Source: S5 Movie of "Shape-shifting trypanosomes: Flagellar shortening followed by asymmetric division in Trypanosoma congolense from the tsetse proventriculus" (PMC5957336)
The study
The authors dissect the proventriculus (the valve between foregut and midgut) from infected tsetse flies, release the trypanosomes into culture medium in wells with glass coverslips, and follow their shape and behaviour over hours to days. In the fly, these cells would next move forward to the mouthparts.

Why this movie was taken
It shows live trypanosomes of proventricular origin in vitro, to complement images of fixed cells. It is a single-panel, transmitted-light movie (the caption does not name the optics; the frames look like phase contrast). No fluorescent marker is described for it. Strain, time in culture, frame interval and scale are not given, and no clock or scale bar is seen in the frames supplied. The caption refers to a "cell on the right", but the two frames supplied show only one larger and one smaller body close together, so it is unsure which object is meant. File order points to S5.

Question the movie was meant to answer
How do these cells look and move relative to one another in culture, and are they dividing?

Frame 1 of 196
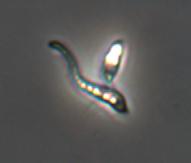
These are *Trypanosoma congolense* cells from the tsetse proventriculus, the stage that would next migrate forward to the mouthparts. A trypanosome is shaped by a corset of microtubules beneath its membrane and driven by one flagellum, which leaves a pocket and runs attached along the body to the anterior end. Before dividing, the cell builds a second flagellum and duplicates its kinetoplast and nucleus, then cleaves lengthwise. *T. brucei* divides unequally in the proventriculus itself, but *T. congolense* proventricular cells were found not to divide inside the fly [PMC3384477]. Put into culture, they attach, shorten and then divide unequally, giving a small daughter [PMC10337175], so an unequal pair here deserves attention.

The larger cell is held in an S-curve, with a slender, probably anterior, end and a broad end tapering to a point. Refractile granules line its wider half, possibly lipid droplets or acidocalcisomes; nucleus, kinetoplast and flagellum are not resolved. The short, stout body is strongly phase-bright. Attached cells in this study become stout with a refractile blunt posterior, so brightness need not mean damage, and its free end may be posterior. Its narrow tip nearly meets the larger cell's broad region. It could be a small daughter still tethered, or a separate neighbour. Whether the two move together or independently will help decide.

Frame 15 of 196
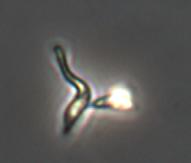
The two bodies behave as a hinged pair, which strengthens the idea of a tethered small daughter. The small body moves first, swinging outward while the larger cell is still nearly at rest. The larger cell's broad half then swings through roughly 80°, deepening its bend, and after a brief rebound settles there. Its slender half barely changes direction in the end. The small body rocks out and back more than once, sometimes bending sharply at its narrow tip, and ends turned the same way as the broad half. That tip stays at the same flank throughout.

The larger cell's flagellum probably drives its own bend, although no beat is resolved. The small body's early start and backward rocking suggest it is not merely carried. In *T. brucei*, late-dividing daughters stay linked near their posterior ends, but which end of the small body is joined here is not visible; adhesion between separate cells remains possible, and no furrow has visibly advanced. The granule row merging into elongated patches probably reflects rolling or defocus. The small body's broad or double outline, while its partner stays sharp, suggests fast movement or tilt rather than swelling.

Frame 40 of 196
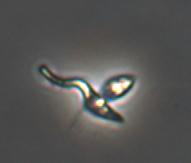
The small body now makes large strokes of its own while the larger cell holds almost still. First the larger cell partly unbends: its broad half sweeps back through about 60°, while the slender half turns the same way by less, and then it nearly stops. Flagellar bending probably powers this. The small body next folds down along its partner's pointed half, springs upright as a slim spindle, drops back, and rises again as a blur before settling. Its partner does not move enough to throw it, so the small cell probably has a beating flagellum of its own, although none is resolved.

The junction survives all this as a flexible hinge. When the small body lies folded over its partner, the two outlines run together at that flank; overlap explains this as well as a cytoplasmic bridge would, and no furrow advances.

The small body finally resolves as a compact, lemon-shaped cell with refractile granules, which supports tilt or motion, rather than swelling, as the cause of its earlier glare. A faint line projecting from the larger cell's flank opposite the junction might be flagellum, but its owner is unclear.

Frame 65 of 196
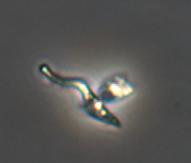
The pair enters a quiet spell in which mainly the small body moves. The larger cell keeps its S-curve, both of its ends shifting by only about 10–15°. The small body rocks about the junction several times, mostly through small angles: its free end dips toward the pointed end, lifts, and dips and lifts again. By the end its free half is broad and smeared, probably through fast motion or tilt out of focus.

Such rocking fits a small cell with its own beating flagellum, as expected of a late daughter that has inherited one. A separate, stuck cell would do the same, and unseen beating by the larger cell or local fluid movement could also rock a loose hinge. The junction neither shifts along the flank nor visibly thins, so division is not shown to progress. The faint line opposite the junction fades early, so whether it was a flagellum stays open.

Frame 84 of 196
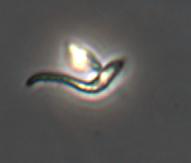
The larger cell turns like a see-saw about its own middle, which suggests that it is held there. After a nearly still start, its broad half and the small body rotate the same way through about 75–100°. The slender half turns in the same rotational sense by less, its tip dipping as the pointed end rises, while the middle of the cell stays in place. Attachment to the glass through the flagellum would do this; *T. congolense* is known to attach by a flagellum-based plaque [PMC10919850]. Flagellar beating probably drives the turn.

A thin filament, probably a flagellum, extends for part of the swing from the larger cell's flank opposite the small body and rotates with the pair. It lies nearly in line with the small body, and a bright band briefly crosses the larger cell between them. The small cell's flagellum could therefore pass over or under its partner, or the filament could belong to the larger cell. If it is the small cell's, the joined tip is probably anterior, its flagellum-bearing end, rather than its posterior. The filament is lost by the end, probably through tilt or defocus, and no cleavage advances.

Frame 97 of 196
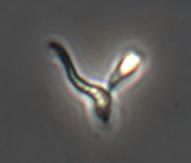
The junction works as a flexible hinge rather than a rigid weld, so last interval's one-piece turn was only a passing state. While the larger cell's broad half turns slowly, the small body rocks against it: its free end swings up, falls back, then swings over again. Both then turn the same way more quickly, the broad half covering well over a right angle in all and the small body rather less, which opens the angle between the small body and the pointed end. The small body's brief double outline suggests a fast flick, as its own flagellum might produce, although no beat is resolved and its partner could still be tugging it.

The joined tip looks almost detached midway, then shows as a fine neck that stays attached through the swing. A narrow bridge late in unequal division would fit, as would adhesion through a flagellum or cell tip, and separation does not occur. The larger cell's granules again resolve as a row, supporting rolling or defocus as the cause of their earlier merging.

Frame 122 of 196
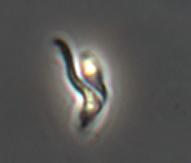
The larger cell now flexes vigorously without swimming away, because its middle appears held in place. Its broad half swings back and forth several times, through about 80° each way, while its slender half follows in the same rotational sense by less, so the cell rocks about a nearly fixed point halfway along. A free cell beating this hard should drift or swim off, so attachment to the glass near mid-body is the likeliest restraint; the pull of a partner alone would not keep the middle still. The beat itself is unresolved.

The small body follows some swings but also moves on its own. It briefly looks two-lobed and then single again, more likely a fast flick caught at both extremes than a division of its own. It then folds over until it lies beside the larger cell's slender half, bending sharply at its thin neck, the sharpest fold so far. There the larger cell's flank is drawn into a corner that runs into the neck, as if the two surfaces were under tension. This modestly strengthens the case for a cytoplasmic bridge between unequal daughters, although firm adhesion or an overlying flagellum could look the same. The neck shows no lasting thinning, so cleavage has not visibly advanced.

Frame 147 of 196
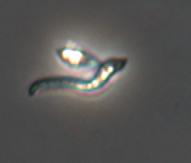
The larger cell flexes back and forth in a repeated cycle, returning to nearly the same postures, as a beating flagellum would bend a stiff but elastic microtubule corset. It bends, largely straightens as its pointed end swings outward, folds back, then straightens again and ends in a fresh bend with the pointed end turned well over a right angle. Both halves swing about the same fixed mid-body point, so the strokes rock an apparently attached cell rather than steer a free one; the beat itself stays unresolved.

The small body unfolds from its partner's side, swings with the cycle, and finally folds back over the slender half. Its neck looks broken when the larger cell straightens, yet the same site is joined again afterward, so those gaps are probably tilt or defocus. A small refractile granule repeatedly appears near the neck, suggesting the tapered part is cell body rather than bare flagellum. Only the last, finest link could be a cytoplasmic bridge, flagellum or adhesion. This fixed site suits late unequal division, but cleavage does not visibly progress.

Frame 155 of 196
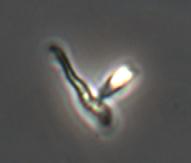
The pair swings round together as the larger cell unbends from a deep curve to a nearly straight rod. Its broad half turns through about 85° and its slender half by less, in the same sense about the fixed mid-body point. The turn runs steadily, without a stop, and quickens sharply just before the end. Flagellar bending, with elastic recoil of the microtubule corset, probably drives this, though no beat is resolved.

The small body unfolds from its partner's slender half and turns the same way by somewhat more. Just before the fastest part of the sweep it again looks two-lobed, then single, while the larger cell stays fairly sharp. That fits a quick flick of its own rather than division, although a roll could look similar.

The neck looks faint and partly separated midway, then clearly joins the same flank, where the larger cell's outline opens toward it. This is consistent with a late cytoplasmic bridge, but adhesion or overlapping halos could look the same, and cleavage does not visibly advance.

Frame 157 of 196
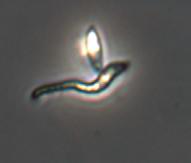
The larger cell and its small partner swing the same way again, mostly in one quick stroke that then slows. The larger cell's broad half turns through about a right angle and its slender half by less, so a nearly straight body finishes in a shallow S-curve. Flagellar bending probably drives this, though no beat is resolved. The small body turns with the first stroke, then almost stops while the broad half keeps turning, closing the angle to the pointed end. That supports a flexible hinge over a rigid weld.

The small body looks broad and dim mid-swing, then slim and sharply outlined with a tapered free end, which fits rolling or a focus change in a spindle-shaped cell, not true swelling. Its tip stays at the same flank, but the larger cell's outline, open there mid-swing, now looks nearly continuous. The opening I counted toward a cytoplasmic bridge is therefore weak evidence, since it varies with tilt and focus; cleavage has not visibly advanced.

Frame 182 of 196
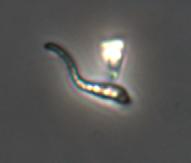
The larger cell has settled into a regular to-and-fro rhythm about its held middle, as expected if a flagellum keeps bending the elastic microtubule corset of a cell fixed to the glass. Its broad half swings down, returns almost exactly to its starting posture, repeats this in a second round of similar size and duration, then starts down a third time. Each swing covers about 75–90°, and a round takes roughly nine frames. The slender half rocks with it in the same rotational sense. In the second round the return stroke is quicker than the swing down, a hint that active bending and elastic recoil may dominate different strokes.

The small body follows the swings but adds larger ones of its own, folding toward the slender half and then springing upright. Its free end repeatedly fans out or doubles while the neck stays narrow and the larger cell stays sharp. That fits rapid pivoting about the junction, probably by its own flagellum, though rolling could contribute; it does not suggest a second division.

The neck now looks faint, with a granule beside it and no clear link. A similarly pale neck rejoined the same flank earlier in this interval, so separation is not shown, and bridge versus adhesion remains open.

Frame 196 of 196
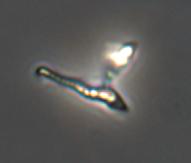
The pair completes another to-and-fro cycle and ends still joined, so the pale neck in the previous frame was not a separation. The larger cell's broad half dips, swings back through about a right angle, then returns almost to its dipped posture before starting to swing back once more, as repeated flagellar bending of an elastic microtubule corset would produce. Its middle stays where it has been while both ends sweep past, so it still behaves as a cell attached near mid-body. During the return its pointed end blurs while the rest stays fairly sharp, so the stroke probably leaves the focal plane, as expected if the middle is held and the posterior is free.

The small body swings with each stroke, folds toward the slender half, then springs back. Its free end finally looks two-lobed while its partner stays sharp, which again suggests a flick of its own.

The neck meets the same flank whenever it is clear. An attached long cell bearing a small, hinged partner closely matches the dividing *T. congolense* pairs recorded elsewhere in this study, in culture and in the fly's proboscis, so late asymmetric division is the likeliest reading. Cleavage neither advances nor finishes in this movie, so the movie alone cannot tell a bridge from firm adhesion.

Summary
A trypanosome is an elastic, microtubule-braced cell that one attached flagellum bends as it beats. Here a long, slender *T. congolense* cell carries a short, stout one hinged to its flank. The long cell seems to be held to the glass near its middle. In the frames measured, a point about halfway along it stays in place from frame 1 to 196, while both ends swing about it like a see-saw. Attachment explains why such vigorous flexing gains no ground.

Activity changes over time. To frame 15 the long cell deepens its bend while the small one rocks. From about frame 23 to 74 the long cell is nearly still, yet the small body folds and springs upright by itself around frames 28–33 and keeps rocking after that. A thin filament, probably a flagellum, is clear at frames 74–82. From about frame 97 the long cell rocks vigorously, and by frames 158–176 one round takes roughly nine frames. The small body folds alongside the slender half by frame 122. The neck sometimes fades, as at frame 182, but always meets the same flank again, so those gaps are probably tilt or defocus. The cells remain joined at frame 196.

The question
The movie answers the motion part clearly: two very unequal cells stay hinged together, the long one rocks about a fixed middle, and the small one also moves by itself.

On division it is strong but incomplete evidence. *T. congolense* proventricular cells do not divide in the proventriculus, but in culture they attach, shorten and divide unequally to give a small daughter [PMC10337175]. Other movies of this study, captioned as asymmetric division, show the same shape: a long cell with a slender end and a small, stout partner hinged to it. Late asymmetric division is therefore the likeliest reading. No furrow advances and no daughters separate here, and nuclei and kinetoplasts are not resolved, so adhesion is not excluded by this movie alone. The short body may be the caption's "cell on the right", but this is uncertain.

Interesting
1. The long cell pivots about its middle, not its slender tip. This study's time course describes attachment moving from the anterior tip to mid-cell as cells shorten, so the pivot probably marks the attached flagellum. The fixed point is fairly certain; its cause is likely. Interference reflection microscopy, gentle flow or non-adhesive glass would test it.

2. The small body strokes while its partner is nearly still (frames 28–33), so it probably has a working flagellum. The filament at frames 74–82 lies in line with it on the other side of the long cell. If it is the small cell's, the joined tip is anterior and the stout free end posterior. High-speed imaging, then staining the same pair for paraflagellar rod and DNA, would settle both.

3. The neck joins the long cell's flank, short of its pointed end. The fixed site is fairly certain; whether it is a cytoplasmic bridge, a flagellar link or adhesion is not. Imaging until separation, electron microscopy, or testing for exchange of a cytoplasmic dye would distinguish them.

